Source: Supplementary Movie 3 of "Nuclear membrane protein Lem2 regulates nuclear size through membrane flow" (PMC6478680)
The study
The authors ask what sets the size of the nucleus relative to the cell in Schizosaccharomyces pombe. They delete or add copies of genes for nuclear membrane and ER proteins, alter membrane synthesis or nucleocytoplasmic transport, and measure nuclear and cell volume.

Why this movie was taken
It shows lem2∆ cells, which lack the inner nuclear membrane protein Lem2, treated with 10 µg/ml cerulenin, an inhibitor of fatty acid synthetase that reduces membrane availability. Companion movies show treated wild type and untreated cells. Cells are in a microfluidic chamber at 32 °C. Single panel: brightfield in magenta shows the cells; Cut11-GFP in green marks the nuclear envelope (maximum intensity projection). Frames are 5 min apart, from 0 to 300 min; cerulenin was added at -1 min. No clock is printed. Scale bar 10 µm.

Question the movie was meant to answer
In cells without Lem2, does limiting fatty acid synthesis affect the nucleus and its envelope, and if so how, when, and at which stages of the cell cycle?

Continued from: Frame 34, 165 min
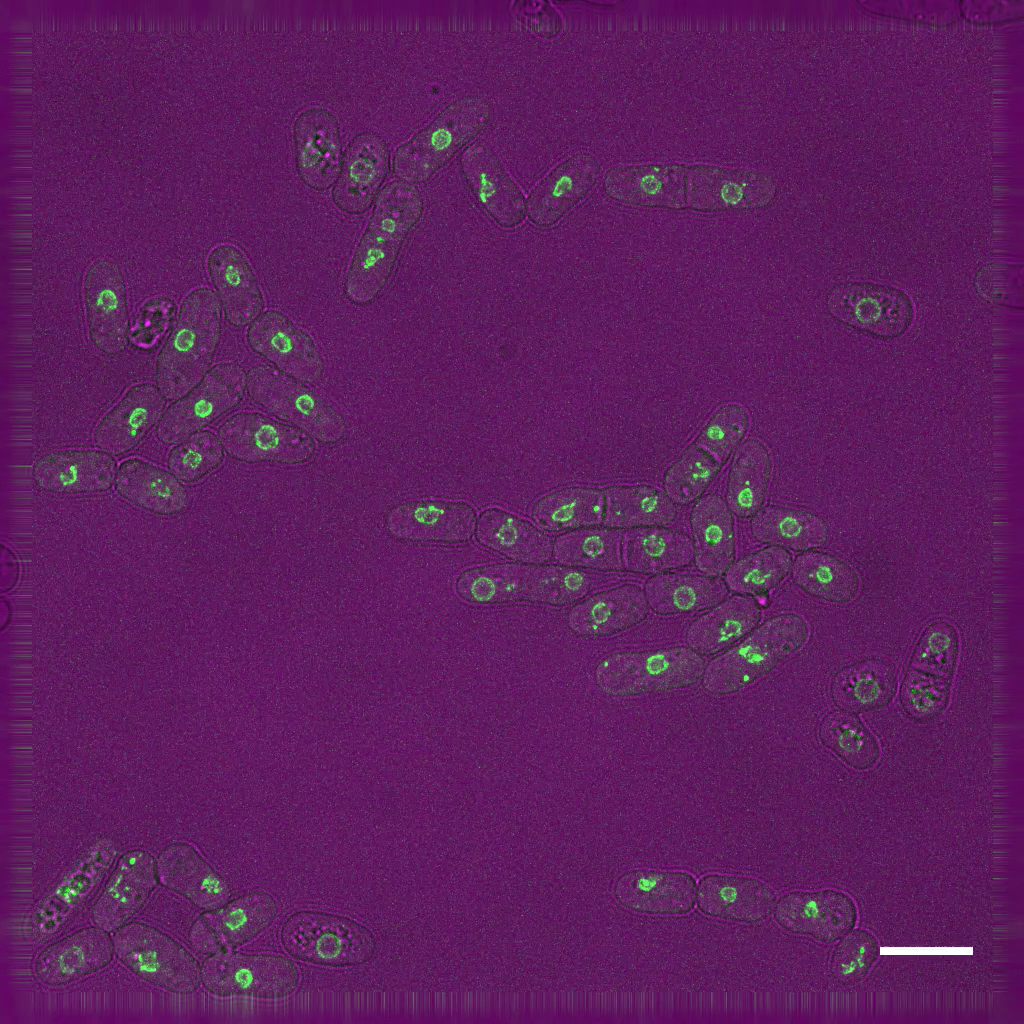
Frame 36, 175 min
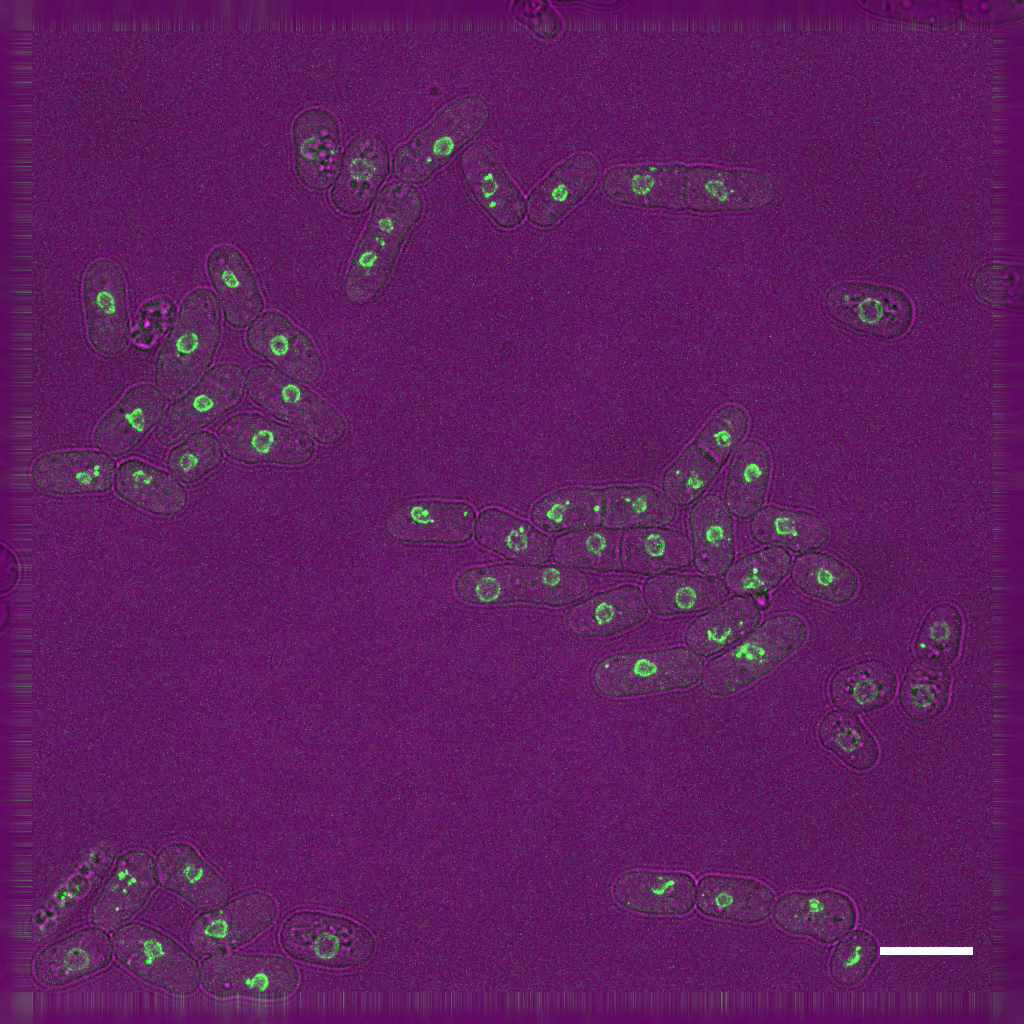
No new nucleus completes division in this interval; damaged envelopes keep cycling between collapse, stretching and partial rounding. In the long central cell, the smaller daughter nucleus moves back from the cell end without catching up in size, consistent with loss of the spindle's outward push but not with rapid correction of the unequal split. The recovering short cell above it still has a ring at 170 min but is patchier by 175 min, so any resealing is probably fragile.

Damage can also reach septated partners: in the upper-right pair, one round nucleus becomes ragged. The left cell of the lower-right chain draws its clumped envelope into a bent bar, perhaps through microtubule force. In contrast, the lower nucleus of the unseptated upper cell gathers into a compact ring, showing that Cut11-bearing membrane can reorganise.

In the small cell ending the lower-right chain, the scattered fragments gather into a single bar, so its membrane too can regroup. The granular lower-left cell loses Cut11 signal, supporting its death, while the right-hand septated pair comes apart.

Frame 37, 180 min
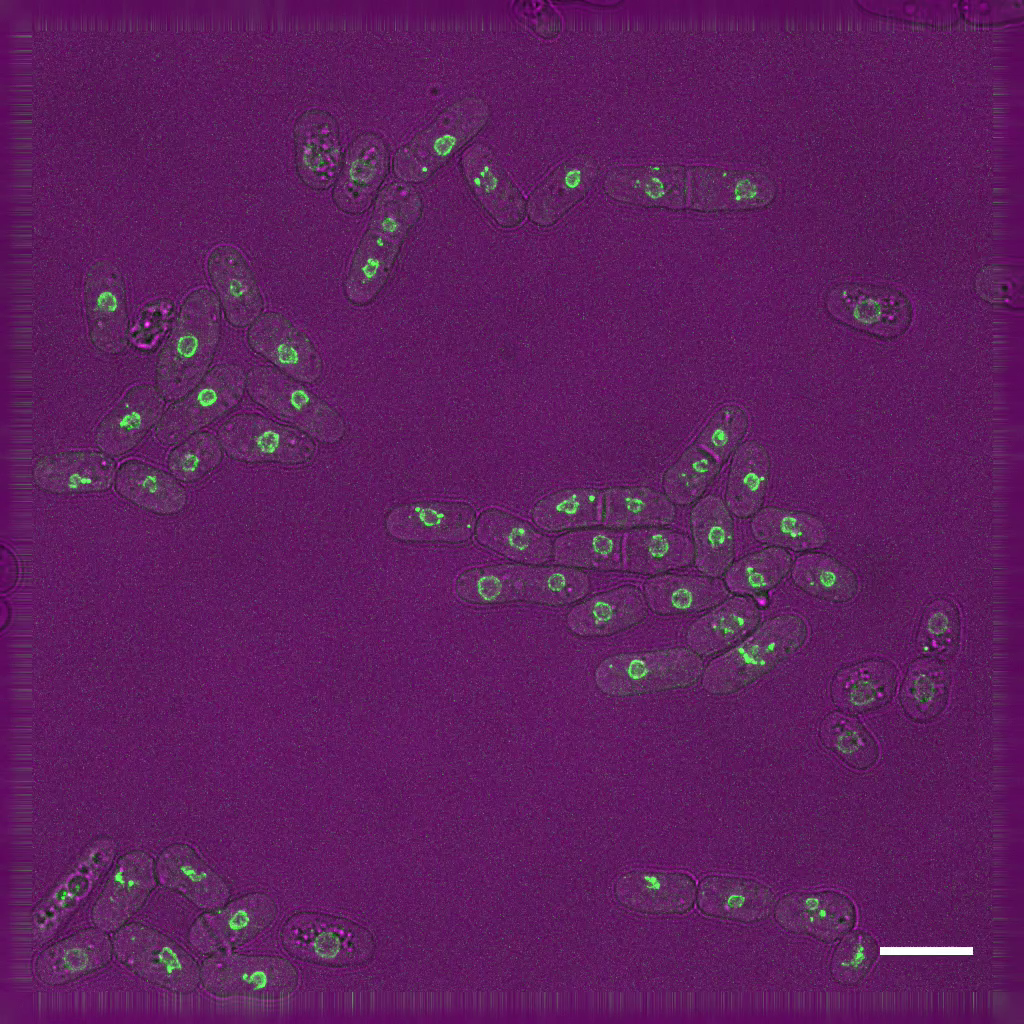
No nucleus completes division in these five minutes; the envelopes keep remodelling in both directions. In the left cell of the central cluster, a crumpled envelope opens into a rounder ring still carrying Cut11 foci, and in the upper group the right-hand cell's compact nucleus becomes a smoother ring nearer the cell end. Such rounding suggests that nuclei can partly refill, probably through resealing and import, although unfolding of the envelope could look similar.

The opposite happens in the top cell of the left-hand cluster, whose nucleus becomes smaller, fainter and more irregular without first elongating, consistent with leakage in interphase. In the lower-left group, one envelope draws out into a bar, while the bent bar in the lower-right chain contracts into a clump, repeating the stretch-and-recoil pattern.

The unequal daughters in the long central cell remain unequal, so their sizes have not quickly equalised. Several neighbouring nuclei stay round, showing that vulnerability still varies between cells.

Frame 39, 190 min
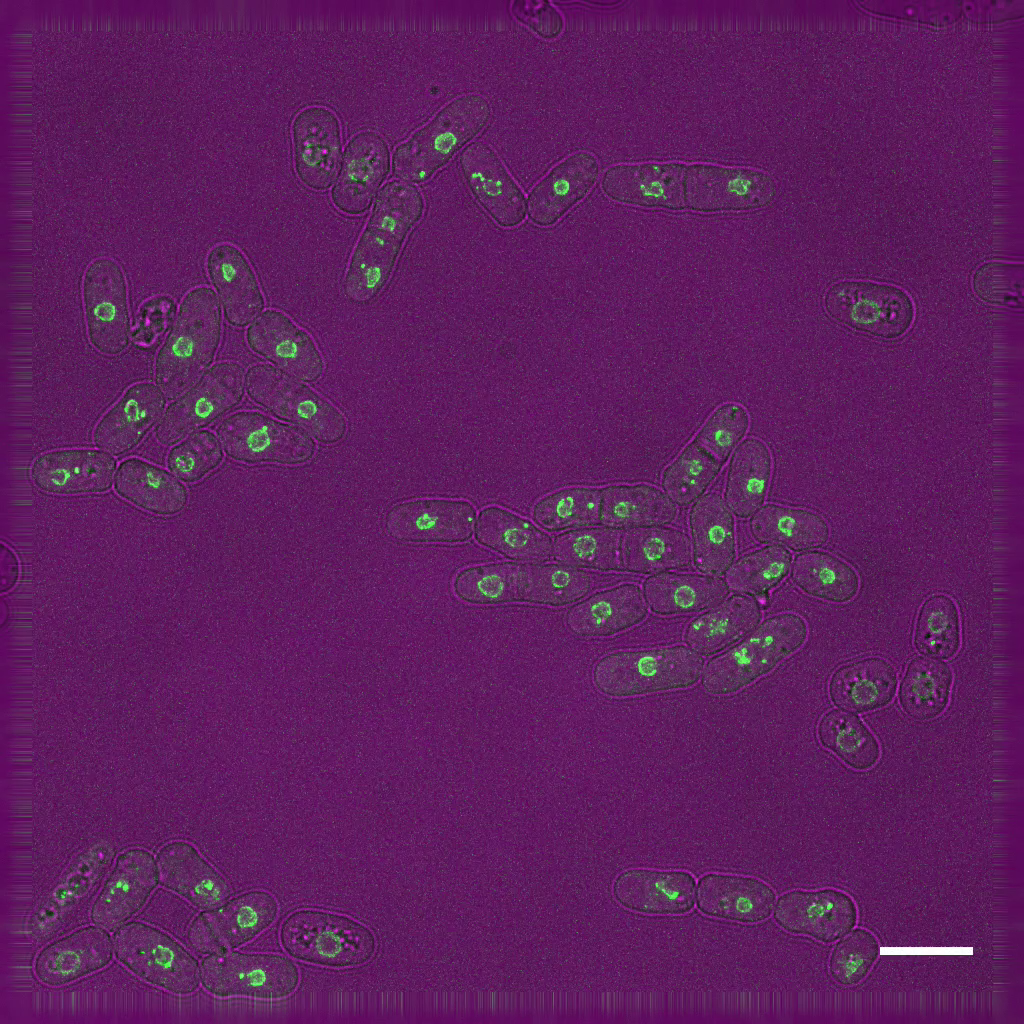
No nucleus divides cleanly in these ten minutes, but cytokinesis catches up with an earlier unequal division. In the long central cell a septum becomes distinct between the large and small daughter nuclei, about half an hour after they parted. The size mismatch is thus being sealed into two compartments, and both nuclei are still smooth and round.

Rounding elsewhere proves short-lived. The left cell of the central cluster, whose envelope had opened into a ring, turns ragged by 185 min and is a compact clump by 190 min, so any refilling there did not last. The left cell of the lower-right chain gathers its envelope, then draws it out again into a bar, without separation. This cell septated long ago and shows no sign of new mitotic entry, so repeated pushing by interphase microtubules is more likely than a spindle. Conversely, a barred envelope in the lower-left group rounds into a small ring with stray foci.

In the upper group, the right-hand cell's compact nucleus moves back toward the cell middle, probably through microtubule centring, and stays small.

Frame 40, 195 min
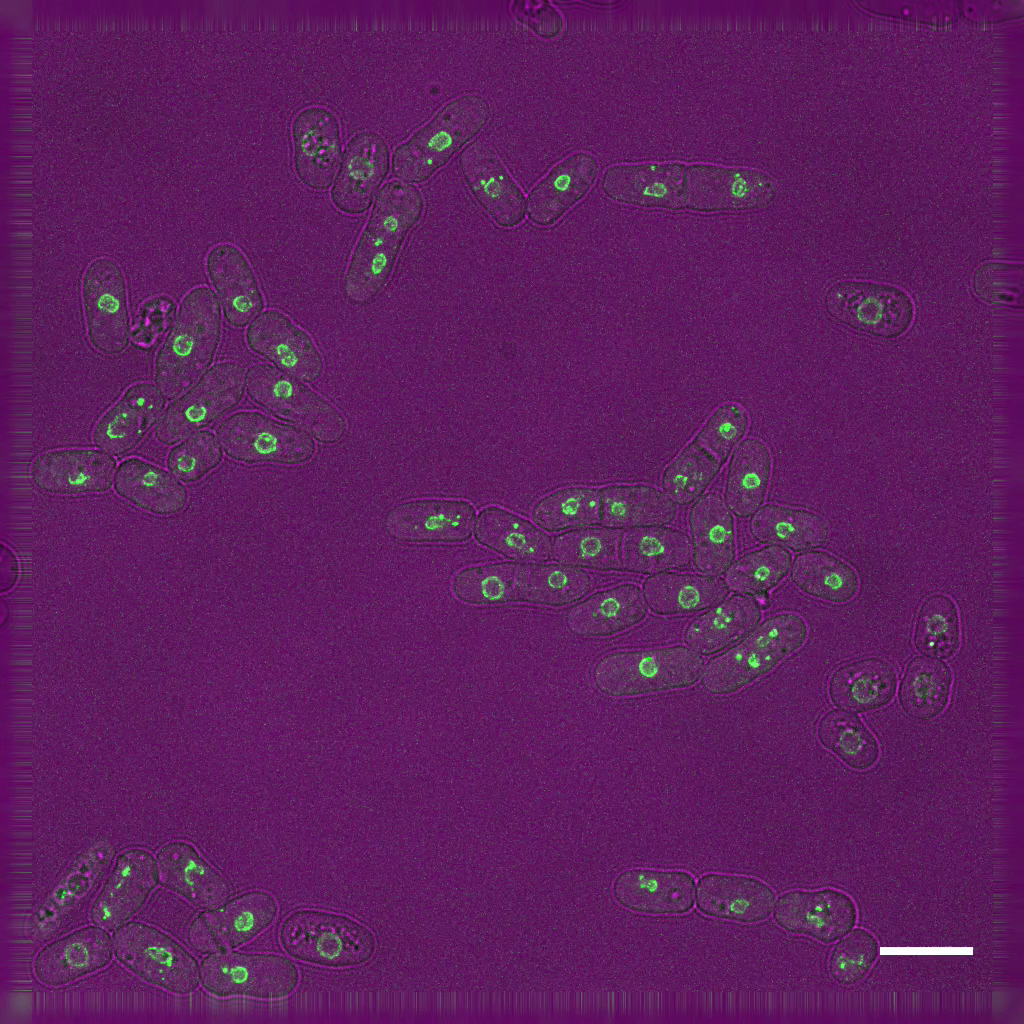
No nucleus divides cleanly, but several keep their envelopes closed while moving far. In the left-hand cluster, one round nucleus crosses from one side of the cell middle to the other. The top cell's small, teardrop-shaped nucleus shifts about 4 µm toward the cell end and rounds into a ring. Such movement probably reflects uneven pushing by microtubules, and the rounding shows that distortion without stretch-and-split can still reverse.

Between them, a neighbour's round nucleus becomes narrow and two-lobed, perhaps from early spindle elongation or interphase deformation; one frame cannot decide. In the cluster's lower-left cell, the envelope opens from an elongated ring into an arc, with Cut11 foci left toward the opposite end, consistent with renewed rupture.

Elsewhere, the lower-left group's clumped envelope spreads lengthwise with Cut11 at both ends, while the lower-right chain's bar contracts. The long central cell's unequal daughter nuclei remain smooth and unequal.

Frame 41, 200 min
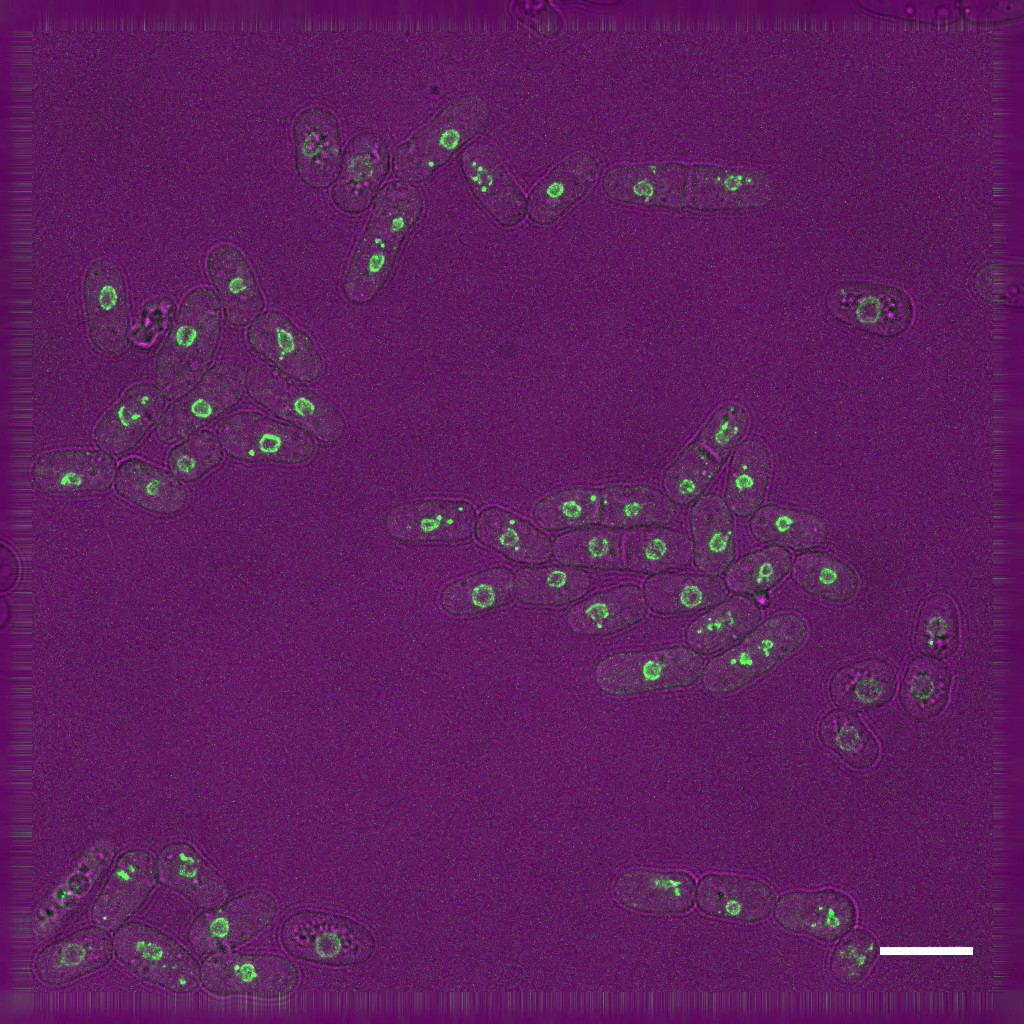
Cytokinesis finishes what the unequal nuclear division began: the long central cell's halves now hinge apart at their septum, leaving one cell with a large nucleus and its sister with a small one. Both envelopes stay closed, so nothing in this interval corrects the mismatch. No nucleus divides cleanly.

In the left-hand cluster, the narrow, two-lobed nucleus becomes a broader teardrop with Cut11 foci trailing behind it. That argues against early spindle elongation and favours interphase deformation, probably by microtubule pushing. Its upper neighbour's small nucleus returns about 2 µm toward the cell middle, while the nucleus of the cell below moves about 3 µm and turns angular. A lower cell's nucleus also becomes angular, with a bright Cut11 focus now separate from it.

Sister cells can behave oppositely. In the septated pair atop the central cluster, the upper nucleus goes from ring to ragged streak while the lower one gathers into a small ring. In the lower-right chain's left cell, the contracted clump spreads again toward the cell end.

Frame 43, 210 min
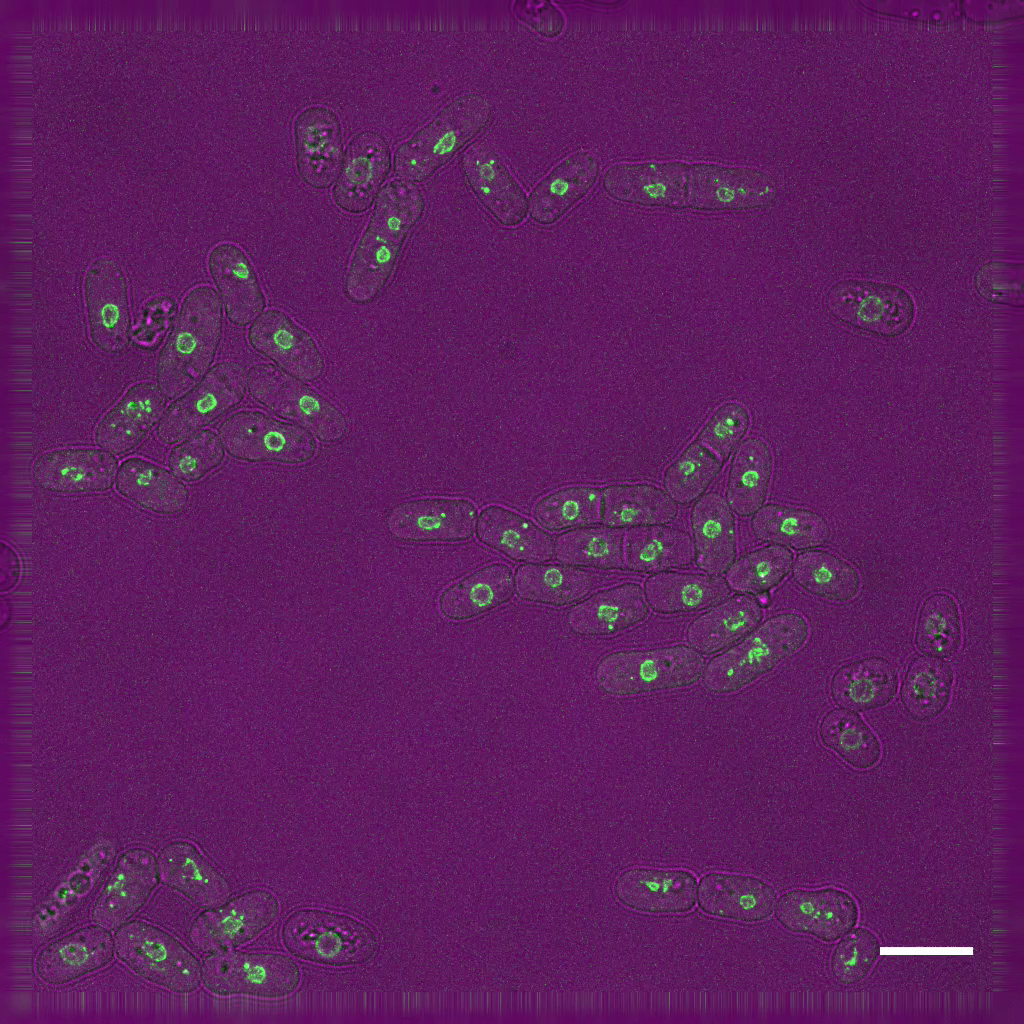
The two ways a distorted envelope can end up now separate within the left-hand cluster, and no nucleus divides. The teardrop nucleus there draws back into a closed, nearly round ring by 205–210 min and loses its trailing Cut11 foci. This supports interphase deformation over early anaphase. The angular nucleus below it also rounds up. In contrast, the envelope that had opened into an arc disperses into scattered Cut11 foci, so that nucleus probably failed to reseal.

New damage still strikes intact nuclei. In the central septated pair, one partner's round nucleus is crumpled by 205 min while its sister stays round. In the lower-left group, a compact ring turns into a ragged mass with stray foci between 205 and 210 min, without stretching first, which fits rupture.

Even scattered membrane can regroup: in the upper group, one cell's Cut11 clumps give way to a small ring beside bright foci. The unequal sisters in the centre keep smooth, mismatched nuclei.

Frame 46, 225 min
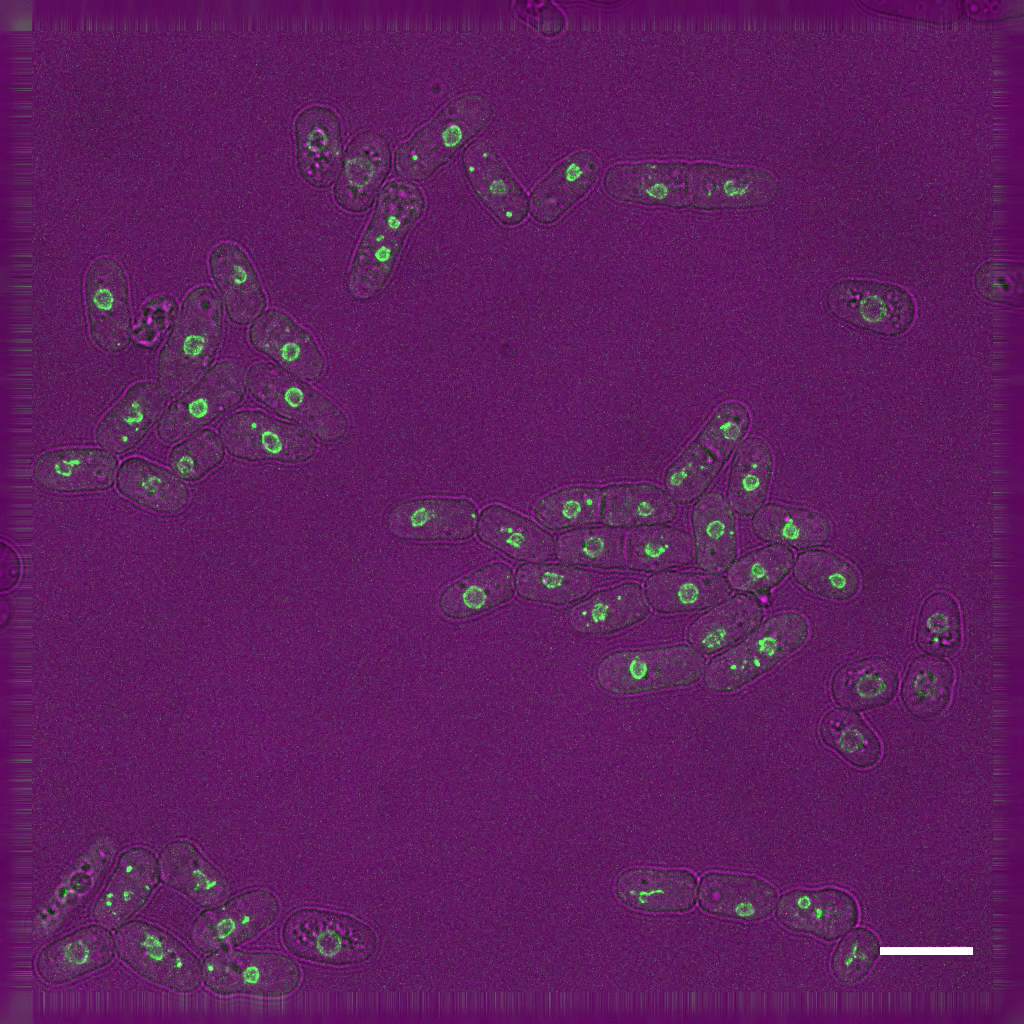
The unequal sisters in the centre now differ in envelope shape as well as size. The small nucleus keeps a ring until 220 min, then is flattened and patchy at 225 min, while its large sister stays smooth and round. The smaller nucleus may have less surface to spare, but one frame cannot show lasting rupture. No nucleus divides.

Collapsed envelopes still reorganise. The right-end cell of the central cluster goes from ragged at 215 min to a compact ring, and at the lower edge a clumped nucleus becomes a ring that leaves Cut11 foci behind. In the left-hand cluster, the scattered foci gather into an irregular mass, so the failure to reseal I inferred at 210 min may not be final, though no closed ring has formed.

Strain also continues: a round nucleus there becomes oval with a separate Cut11 focus. The lower-right chain's left cell extends its envelope into a thin bar about 4 µm long, probably through renewed microtubule pushing, again without separation.

